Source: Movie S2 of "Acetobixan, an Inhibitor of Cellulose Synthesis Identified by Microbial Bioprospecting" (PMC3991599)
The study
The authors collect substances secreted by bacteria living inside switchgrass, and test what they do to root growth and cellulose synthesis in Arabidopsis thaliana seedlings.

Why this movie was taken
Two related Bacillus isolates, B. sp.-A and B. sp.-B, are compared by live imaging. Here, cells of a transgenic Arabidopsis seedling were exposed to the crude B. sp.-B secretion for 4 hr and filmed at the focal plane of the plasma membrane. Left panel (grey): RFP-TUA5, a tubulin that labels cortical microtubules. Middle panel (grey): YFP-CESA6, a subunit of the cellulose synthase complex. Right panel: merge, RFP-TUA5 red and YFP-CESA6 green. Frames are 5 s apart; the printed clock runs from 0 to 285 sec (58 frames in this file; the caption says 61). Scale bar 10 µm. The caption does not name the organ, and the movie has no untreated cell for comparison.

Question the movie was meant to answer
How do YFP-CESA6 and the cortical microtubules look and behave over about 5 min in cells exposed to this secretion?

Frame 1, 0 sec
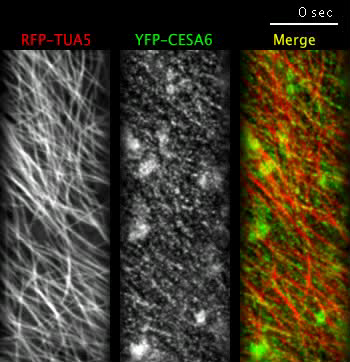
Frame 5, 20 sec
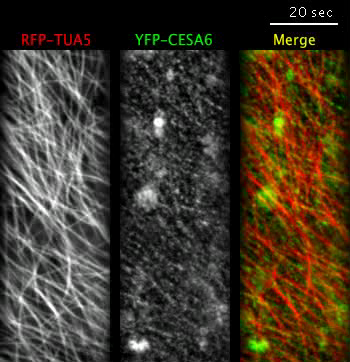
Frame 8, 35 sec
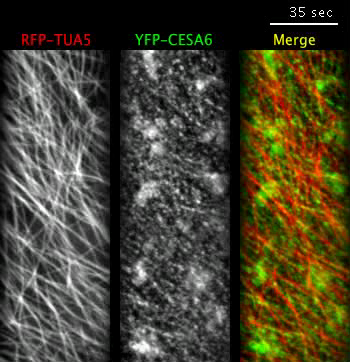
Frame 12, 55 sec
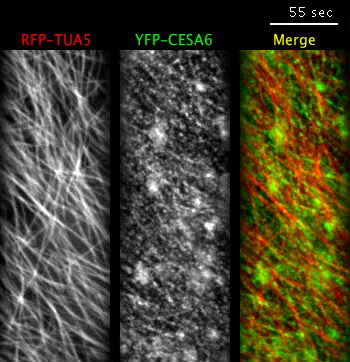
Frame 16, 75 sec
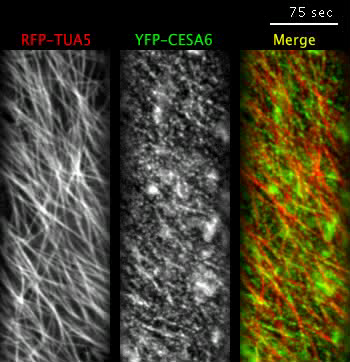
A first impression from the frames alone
CESA6 pattern fits where microtubules ran 1.5–3 min earlier better than where they run now. Frames (as measured in the notes): the array keeps its mean oblique axis, but few strands of the first frame survive in place by 4–5 min, and CESA6 puncta match earlier microtubule positions better than present ones in all parts of the cell. Established: microtubules guide complexes, but complexes can keep going on existing paths when microtubules are lost. Inference: in this cell the tracks remodel faster than the complexes are redistributed, so the CESA6 pattern acts as a short memory of the array, perhaps held by new microfibrils. A still-image colocalisation score would then report weak guidance when guidance is only delayed. It is unknown whether the secretion lengthens the lag. A slow change in focus or declining CESA6 contrast could mimic part of it.

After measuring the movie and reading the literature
Cellulose-making complexes trace where microtubules used to run
In the one plant cell filmed, the cellulose-making complexes line up better with where microtubules were two to three minutes earlier than with where they are now, as expected if complexes stay on a path for many minutes after the microtubule that set it has gone.

This rests on one cell, it did not repeat in the only other movie, and its cause could not be tested. Within that cell it is very clear.

Cellulose synthase complexes move through the plasma membrane, usually along cortical microtubules. The first reader proposed that here they fit earlier microtubules better than present ones. With the large bodies masked, the correlation is 0.27 with microtubules 110-210 s earlier, about 0.16 with present ones and near zero with those 200 s later; displaced controls scatter around zero. Microtubules 125 s earlier win over present ones in 33 of 33 CESA frames, future ones in 0 of 33, and in 17 of 18 tiles. The optimum is a plateau, so "1.5-3 min" is only a rough figure.

Place tells the same story. Where a microtubule stood 125 s ago but has gone, CESA is slightly above average; where one has newly come, CESA is low (+0.055 against -0.225).

Obvious artefacts fail. Both channels flicker together at zero lag, so the stacks are in step. Channel offset is a pixel or two, fine contrast is steady. The direction of time rests on the printed clock; my front tests did not show the faster loss expected of microtubules.

Why the lag? The puncta spread along the array at about 350 nm/min, the published speed of membrane complexes. Bright microtubule pixels fall to 41% retained after 2 min and 29% by the end, where chance is 25%. If CESA simply accumulates on microtubules and fades over 7-15 min, the measured turnover predicts a lag of 130-190 s and a past-to-present ratio of 1.46-1.60; observed is a plateau at 100-200 s and 1.5-1.65. Slow turnover is therefore enough, though not proven. The first reader's microfibril memory is possible but not needed. A guidance score from single frames would indeed be low here.

Movie S1, where B. sp.-A cleared the complexes, peaks at zero lag and shows no past bias by tile (9 of 18). It shows the method can find a zero lag, but it is not a fair repeat. With no mock movie, nothing links the lag to the secretion.

The paper does not report it. Its figure of this experiment averages 61 frames and erases time order; the text reports only no clearance and no microtubule change. That trajectories can follow wall tracks after microtubules go is known (PMC9065968). Left as new is the measured lag without microtubule poison. Searches for such a time shift found nothing, in open papers only.

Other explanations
1. CESA and tubulin stacks out of step: 3%. For: would give a fixed lag. Against: shared fast fluctuations at lag 0; plateau, not a peak.
2. Focus drift or changing CESA contrast: 5%. For: CESA mean varies (65-87). Against: per-frame normalised correlation, steady fine contrast, 33 of 33 frames, four time windows.
3. Lateral drift plus channel offset: 2%. Against: spatial search leaves the lag.
4. Large bodies: 1%. Against: same with and without mask.
5. Microtubules leaving CESA-rich lines: 5%. Against: present MT keeps a positive weight.
6. Movie backwards: 3%. For: fronts show no faster loss. Against: printed clock, and it would make complexes predict microtubules.
7. New complexes steered by existing microfibrils: perhaps 25% as a contributor; the full-history model no longer requires it, but cannot exclude it.
8. Secretion lengthens the lag: cannot tell, no mock movie.

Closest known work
Nearest opened: PMC9065968 (passages). Review stating that CESA trajectories are guided by microtubules 'but also by the tracks of cellulose microfibrils already present in the wall', citing Chan & Coen 2020 (not opened, not found in PMC); late oryzalin only partly perturbs patterning. Same: path outlasts microtubule. Differs: drug removal in secondary-wall cells, no lag.
PMC3952479 (passages): complexes follow microtubules at 300-350 nm/min and rotate with them. Differs: no minutes-scale lag.
PMC6161165 (passages): speed equal on and off microtubules, domains from 5-min projections. Differs: projection hides delay.
PMC9477734 (passages): complexes migrating independently of microtubules in young cotyledons. Differs: not compared with earlier microtubules.
PMC7260726 and PMC10656550 (passages): csi1 uncoupling; delivery. No lag.
PMC6382854 (passages): nothing relevant found.
Time-shift searches found nothing. Left as new: the lag, its past/future asymmetry and its size, in one drug-free-of-microtubule-poison cell.

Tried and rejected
Rejected: stacks out of step, focus or contrast trend, misregistration with drift, large bodies, display normalisation, repulsion. My own first reading that the lag exceeds what persistence gives was withdrawn: the shortfall in a check came largely from missing pre-film history. My reading of a weak past bias in S1 was also dropped: 9 of 18 tiles is chance. Inconclusive: global jitter, arrow of time, kymographs.

